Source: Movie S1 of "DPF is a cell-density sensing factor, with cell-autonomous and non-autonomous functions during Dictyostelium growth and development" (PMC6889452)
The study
Dictyostelium amoebae grow as single cells and enter a multicellular developmental programme when starved, depending on cell density. The authors study a protein they call DPF and ask what it does in growth and development, using cells that lack it or make too much of it.

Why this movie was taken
It follows a mixed population, 9 wild-type cells to 1 C-GFP OE cell, plated for development. C-GFP OE cells are wild-type cells overexpressing DPF with GFP fused to its C-terminus. Green is this GFP and so marks the overexpressing cells; wild-type cells carry no label and are seen only in the grey transmitted-light image (DIC according to the paper). Single panel, 1.62 x 1.06 mm field, scale bar 300 µm. The printed clock runs from day 0, 0:00 to day 0, 10:00 (h:min), about 10 min per frame judging by the frame count. The surface and plating density for this movie are not stated.

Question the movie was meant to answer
When the two kinds of cell develop together, how do the green and unlabelled cells behave, and where is each found over time?

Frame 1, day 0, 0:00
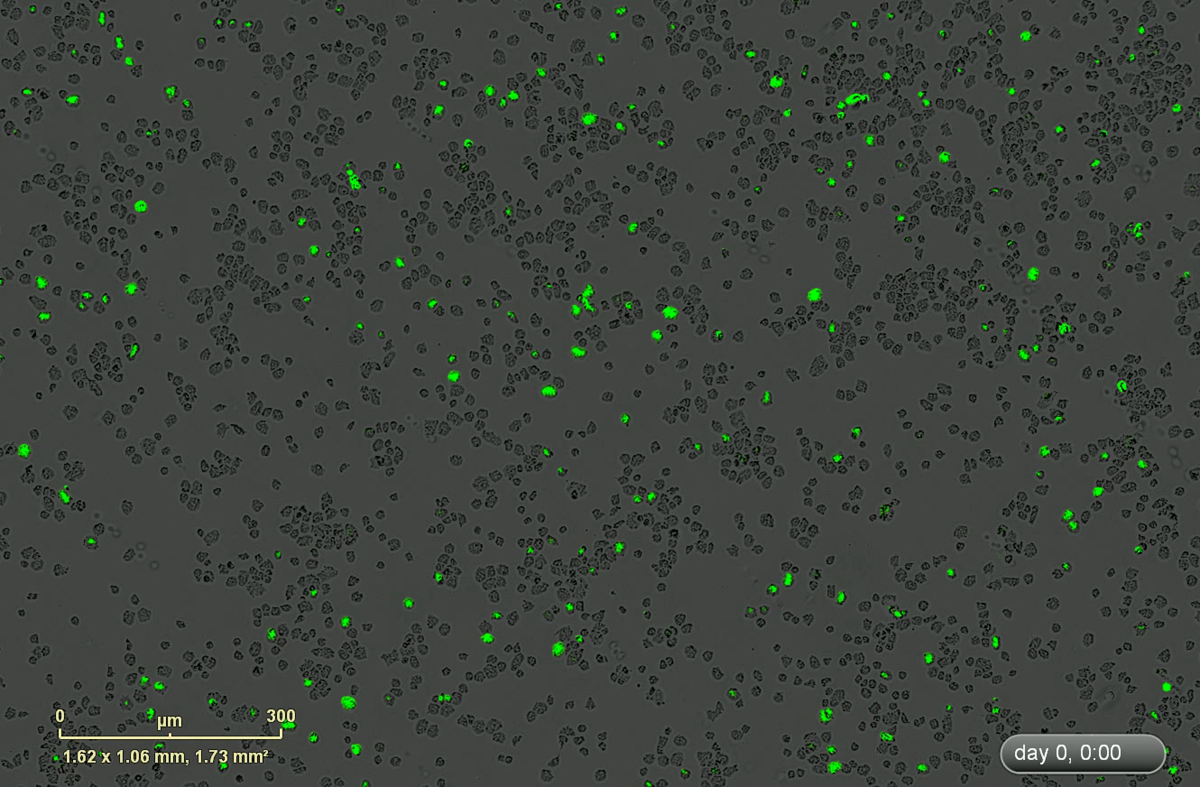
These are Dictyostelium amoebae at the start of starvation, still living as single cells. In work on this organism, starving cells stop growing, use secreted factors to sense whether enough neighbours are present, and switch on the cAMP signalling genes. Within several hours, some cells emit cAMP pulses. Neighbours detect these through surface receptors, crawl toward the source and release cAMP themselves, so waves spread outward while cells move inward, adhere head to tail in streams and build mounds. Here wild-type cells outnumber DPF-GFP overexpressers about nine to one, so the mixture tests whether excess DPF changes how a cell responds when it shares its neighbours' signals: does it join, lag, lead or stay out?

At this moment the population has not begun to aggregate. The cells are rounded or irregular rather than elongated and aligned, and they lie scattered with only loose patches, probably chance crowding from plating, and no streams or centres. The overexpressers are interspersed throughout, some alone and some touching wild-type cells, so there is no obvious sorting yet. Their GFP varies widely from cell to cell, probably reflecting uneven expression, so some very dim overexpressers may pass for wild type.

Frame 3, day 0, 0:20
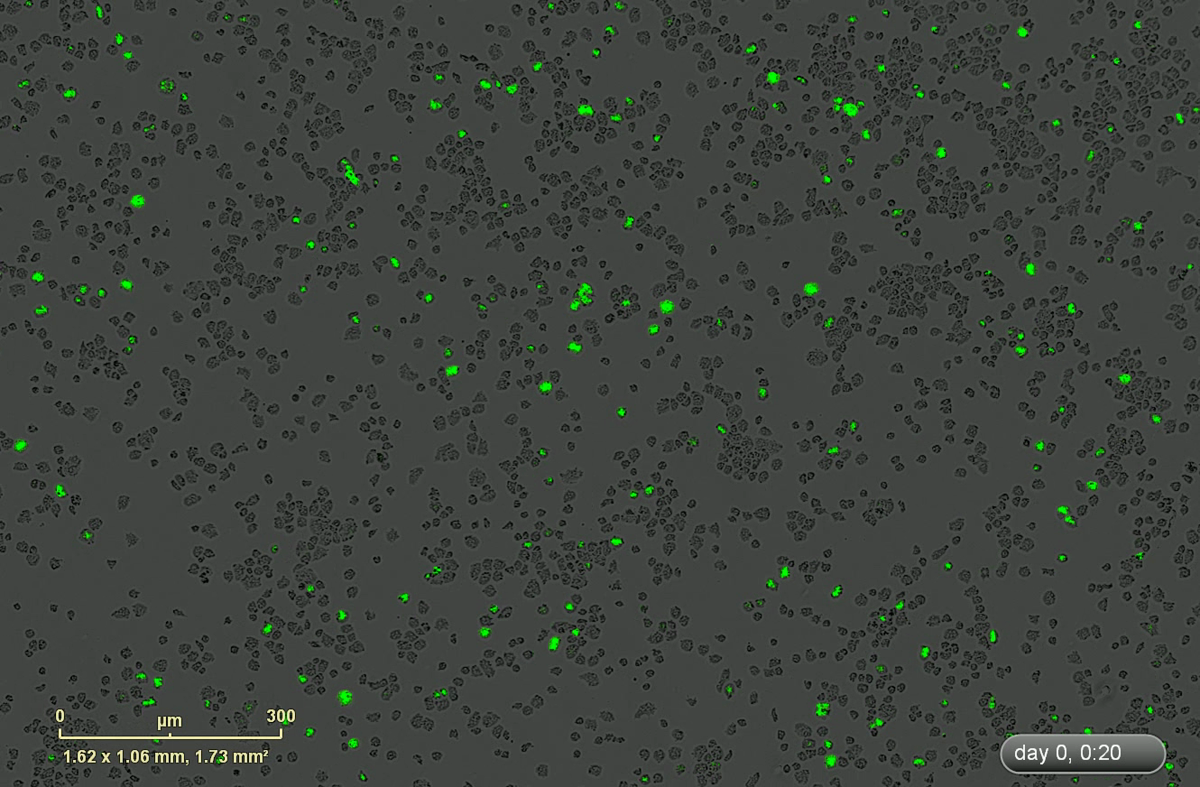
The amoebae are still in the pre-aggregation phase, and they hold their places more than they travel. Over these 20 minutes most DPF-overexpressing cells move only about 2 µm per 10 minutes once the drift of the whole field is discounted, far less than a cell diameter. Of the unlabelled cells that stand alone, roughly half still lie largely on the same spot 10 minutes later, while the others change outline or shift by about a cell diameter. Such shape changes fit actin-driven pseudopods being extended and withdrawn, and show that many cells are alive and active.

No cells have lined up head to tail, and the loose patches persist without clearly recruiting cells from around them. This is expected so early: in other work, starved cells need hours to build up enough cAMP receptors, adenylyl cyclase and adhesion proteins to relay pulses and stream, though this movie does not report those molecules. The overexpressers remain intermixed, including a few small groups already touching at the start, so excess DPF has caused no visible sorting so far.

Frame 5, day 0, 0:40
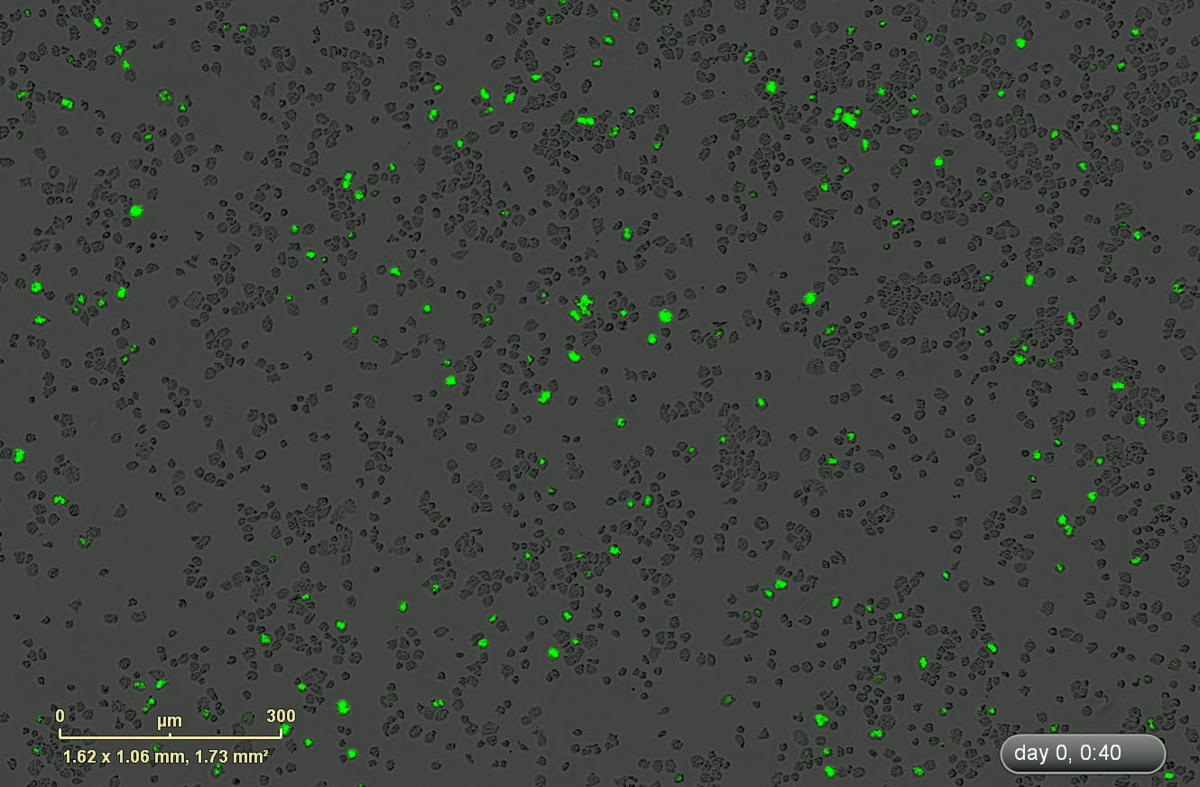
The amoebae remain in the pre-aggregation phase, jostling with their neighbours without gathering around a centre. Once the shared field drift is discounted, most DPF overexpressers move only 1 to 2 µm per 10 minutes, and only about one in thirty covers more than 15 µm. The exceptions are mostly small and dim, and one of them slips round a brighter neighbour. Isolated wild-type cells seem somewhat more restless, though about half of them also hold their places. Some wild-type cells close up into small touching groups, while the crowded patch near the middle of the field looks slightly looser. That supports chance crowding over an early aggregation centre, which should draw in surrounding cells.

The cells are probably making these short, uncoordinated moves with actin-driven pseudopods while still building their cAMP-relay machinery. With frames about 10 minutes apart, brief responses to cAMP pulses could be missed, but any signalling has not yet produced lasting alignment or net inward movement. Overexpressers are still distributed among the wild-type cells, so excess DPF has not separated them, and their slowness is shared by many unlabelled neighbours.

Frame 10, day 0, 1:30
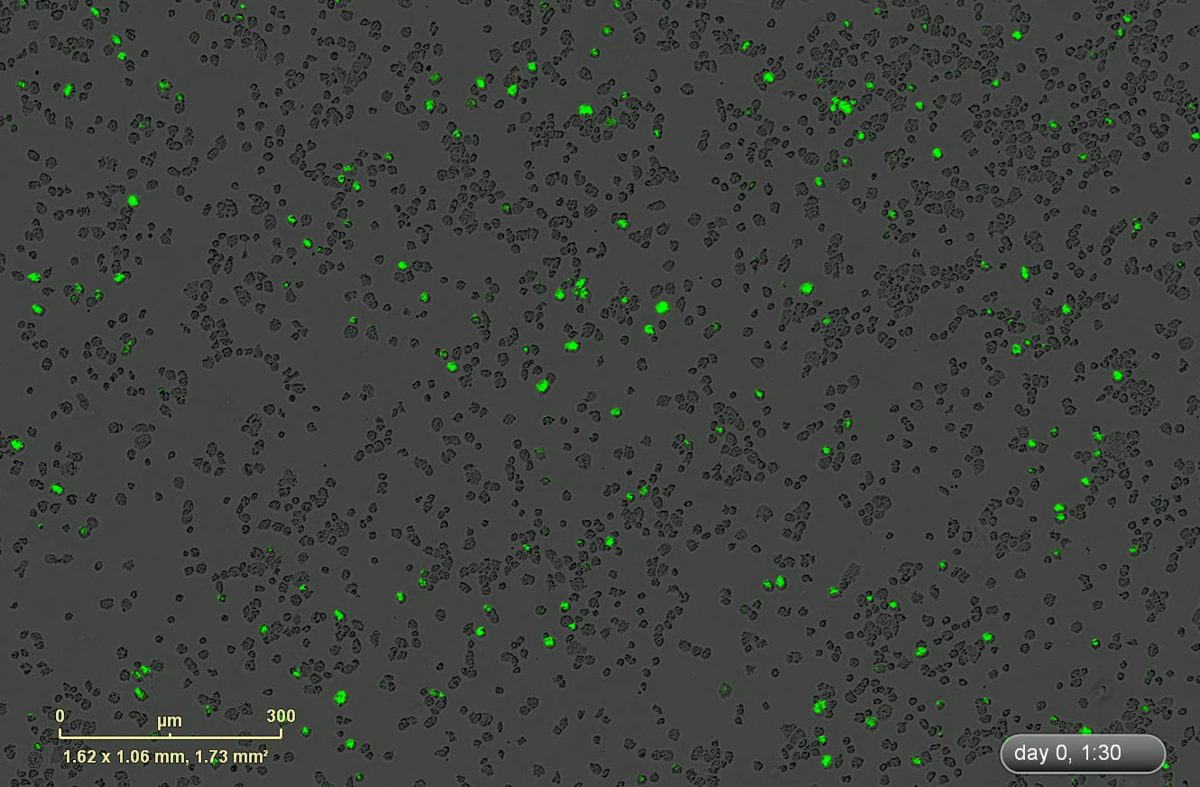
The amoebae are still in the pre-aggregation phase, and over these 50 minutes they spread apart rather than gather. Several crowded patches of wild-type cells loosen, including those near the middle and to its right, and their cells end up more evenly spaced. This further supports chance crowding rather than early centres. Unbiased crawling would be enough to thin such patches. Secreted repellents such as AprA, known from other work to push Dictyostelium cells apart, might contribute, but this movie cannot separate the two.

The overexpressers behave similarly: one cell pulls away from a small group of them near the middle, while two touching ones round up together into a compact pair. Most of the bright cells otherwise keep nearly the same arrangement, so their net movement is small even though their outlines change. Neither cell type forms lasting chains or converges on a point, as expected if the cAMP relay is still being built, and excess DPF has produced no clear sorting.

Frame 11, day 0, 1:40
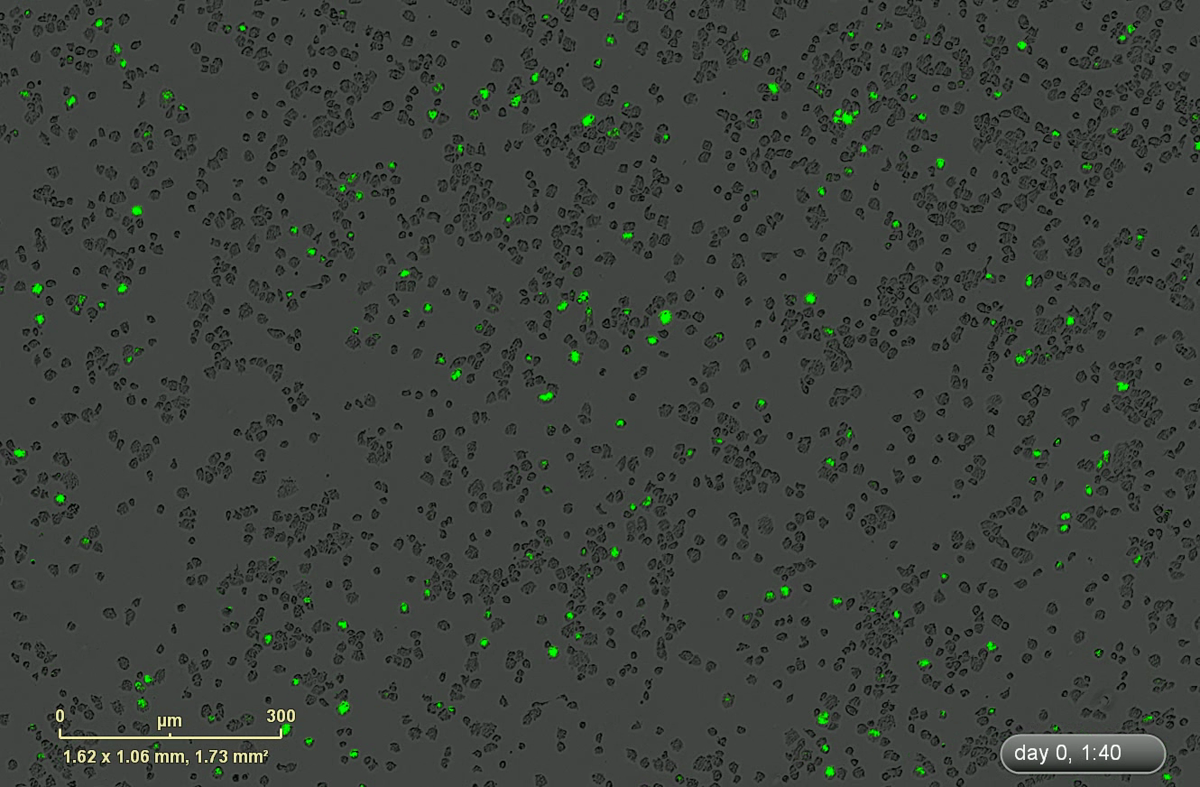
The amoebae are still pre-aggregative: over these 10 minutes they remodel their edges and trade immediate neighbours, but build no streams or centres. Once the shared field drift is discounted, most cells of both kinds move a cell diameter or less in no common direction. The crowded wild-type patch right of the middle opens slightly, continuing its earlier loosening, while a few other wild-type cells close up into small groups. This local making and breaking of contacts fits pseudopod-driven crawling with weak adhesion, not attraction to a cAMP source.

In the small overexpresser group near the middle, one cell stretches out and separates from its close partner, so excess DPF does not lock these cells together. Elsewhere, the brightest overexpressers largely hold their places among wild-type cells. A single elongated cell is not evidence of developmental polarity, which should appear as sustained, shared alignment.

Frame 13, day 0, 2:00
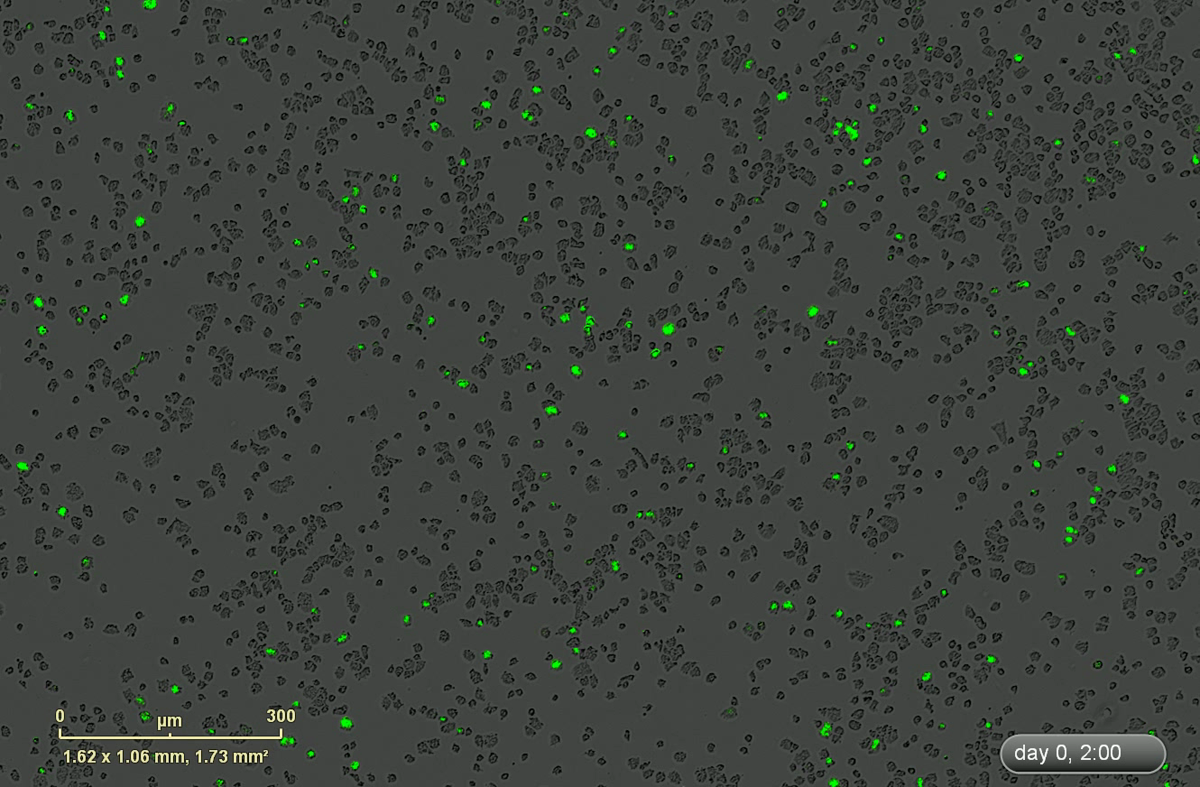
The amoebae are still pre-aggregative, making and breaking contacts locally rather than travelling toward a centre. After the shared field drift is discounted, most DPF overexpressers still move only about 2 µm per 10 minutes; those that can be followed from the start have typically shifted just 4 µm in two hours. In other work cells starved for one hour crawl at about 8 µm per minute, although they keep revisiting the same place (PMC2729374), so this population is unusually sluggish. Some wild-type cells draw into tighter groups below the middle of the field, but the surrounding cells do not stream in, so chance encounters with brief adhesion explain this better than a cAMP source.

A few isolated wild-type cells are stretched and point in different ways; these are probably individual crawling shapes, not the shared elongation of chemotaxing cells. Overexpressers still touch both their own kind and wild type, with no visible sorting at two hours. Their DPF-GFP is fading: cells that can be followed have lost about a third of their signal since the start. Reduced synthesis, loss of the protein and bleaching would all do this, and the movie cannot separate them, but dim overexpressers will increasingly pass for wild type.

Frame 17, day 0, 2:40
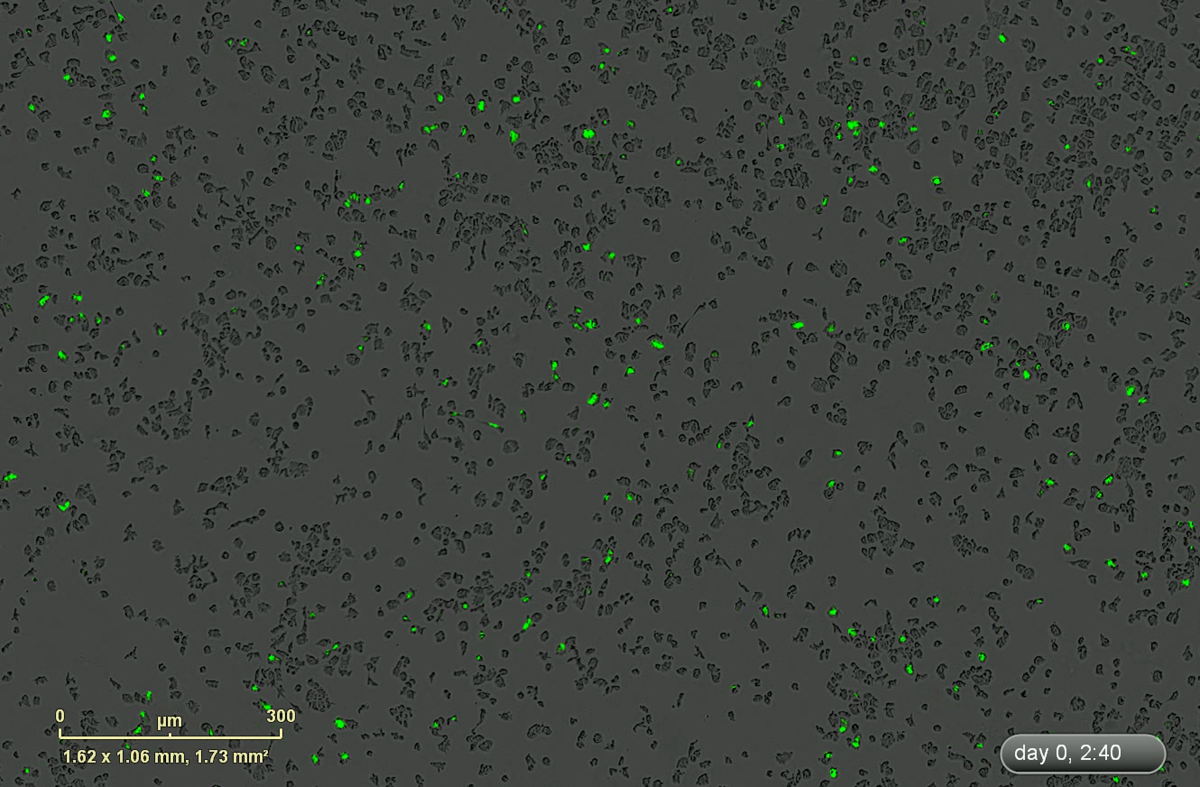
The amoebae wake into motility between 2:10 and 2:40, though still without aggregating. DPF overexpressers that moved about 2 µm per 10 minutes at 2:00 move roughly 5 µm by 2:20 to 2:30 and 10 µm by 2:40, and isolated wild-type cells stop holding their places over the same half hour, so both kinds switch together. Shape changes more gently: typical cells keep their area and become only slightly elongated, while narrow, spiky cells appear here and there across the field. One near the middle trails a very long, thin process, perhaps a stretched tail still stuck to the surface, or a bridge between separating cells. Known early development includes such polarisation, as actin-driven protrusion concentrates at the front and myosin II contracts the rear.

The overexpressers take part: some are now elongated, and many travel more than a cell diameter. The small group near the middle strings out, then partly disperses, so its earlier clustering was not stable adhesion or a centre.

The cells of both kinds move in mixed directions, with no streams. This suggests greater motility before coordinated cAMP relay, although the movie does not report cAMP. There is still no clear sorting.

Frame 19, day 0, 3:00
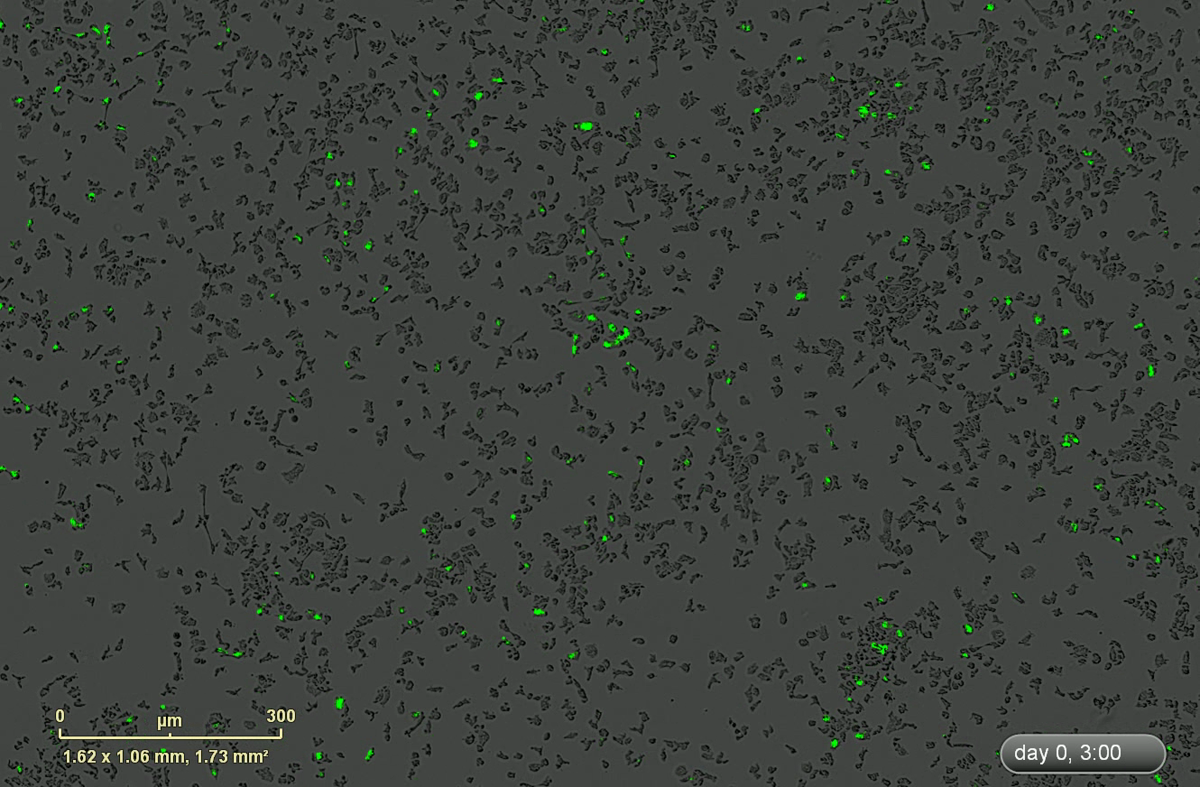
The amoebae are now starting to gather: for the first time, many cells make sustained moves toward shared points. Near the middle, several separate DPF overexpressers close in from 2:40 to 2:50 and continue until 3:00, some covering several cell diameters. Beside them, wild-type cells bunch at 2:50, then loosen into elongated cells, so this gathering is still unstable. Other loose groups tighten to the right of the middle and in the lower part of the field. Probably some cells now emit cAMP that neighbours can detect and relay, though local adhesion could contribute. There are no long streams yet, and these groups may not all become lasting centres.

Overexpressers join several groups, while the group right of the middle and one at lower left are mostly wild type. The tight overexpresser cluster hints at local preference or early gathering, but those cells began as neighbours, so it does not establish sorting. Excess DPF clearly does not block inward movement.

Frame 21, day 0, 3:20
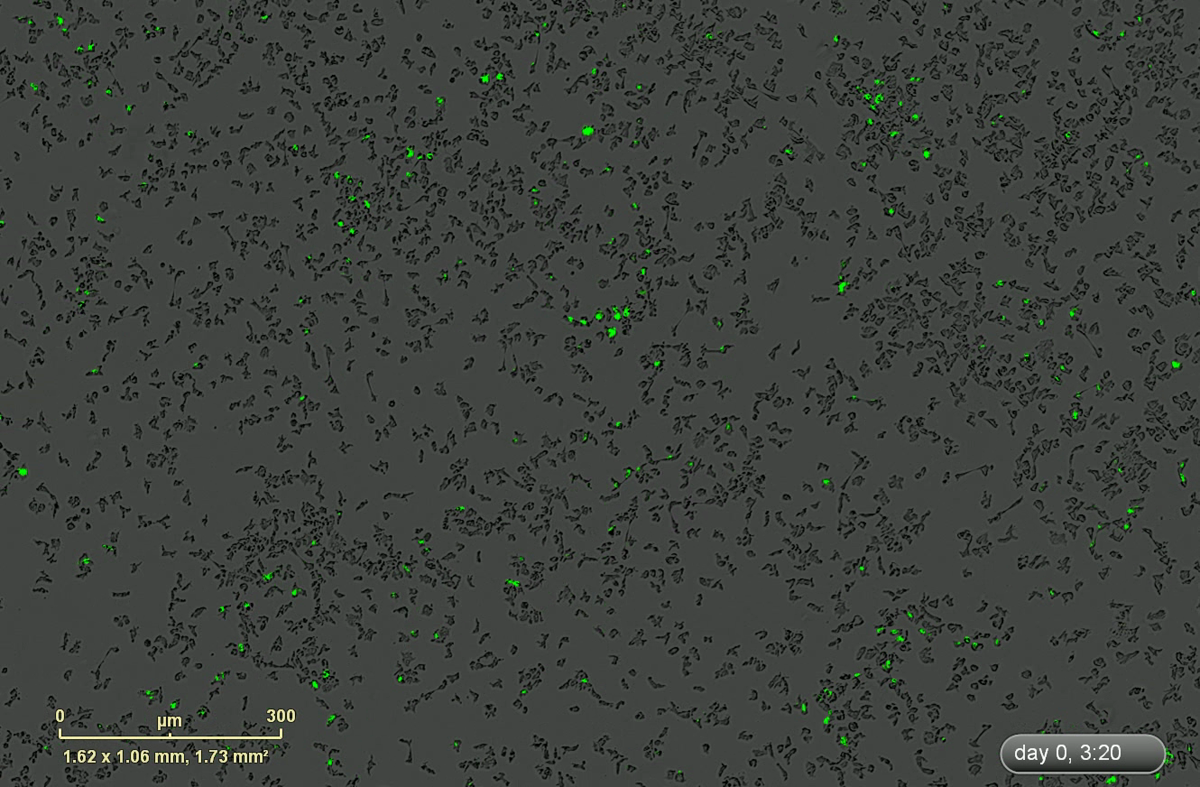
The amoebae are still in early, unstable aggregation: they polarise and form short-lived associations, but no centre yet holds and grows steadily. The mostly wild-type group right of the middle loosens by 3:10 and is spread more broadly at 3:20, and the mixed group in the lower part of the field also opens out. At lower left, wild-type cells remain crowded in a broad, loose patch. Probably cAMP signalling is still intermittent and local, with adhesion too weak to hold cells between pulses, though the movie reports neither.

Some cells now line up end to end in short chains. One below the middle includes several dim overexpressers alongside wild-type cells, so excess DPF does not prevent mixed alignment. The overexpresser cluster near the middle tightens at 3:10, then partly opens into a short row by 3:20, making it more persistent than its neighbours but not yet a mound. One very bright overexpresser above it barely moves, unlike most others, so it is not representative.

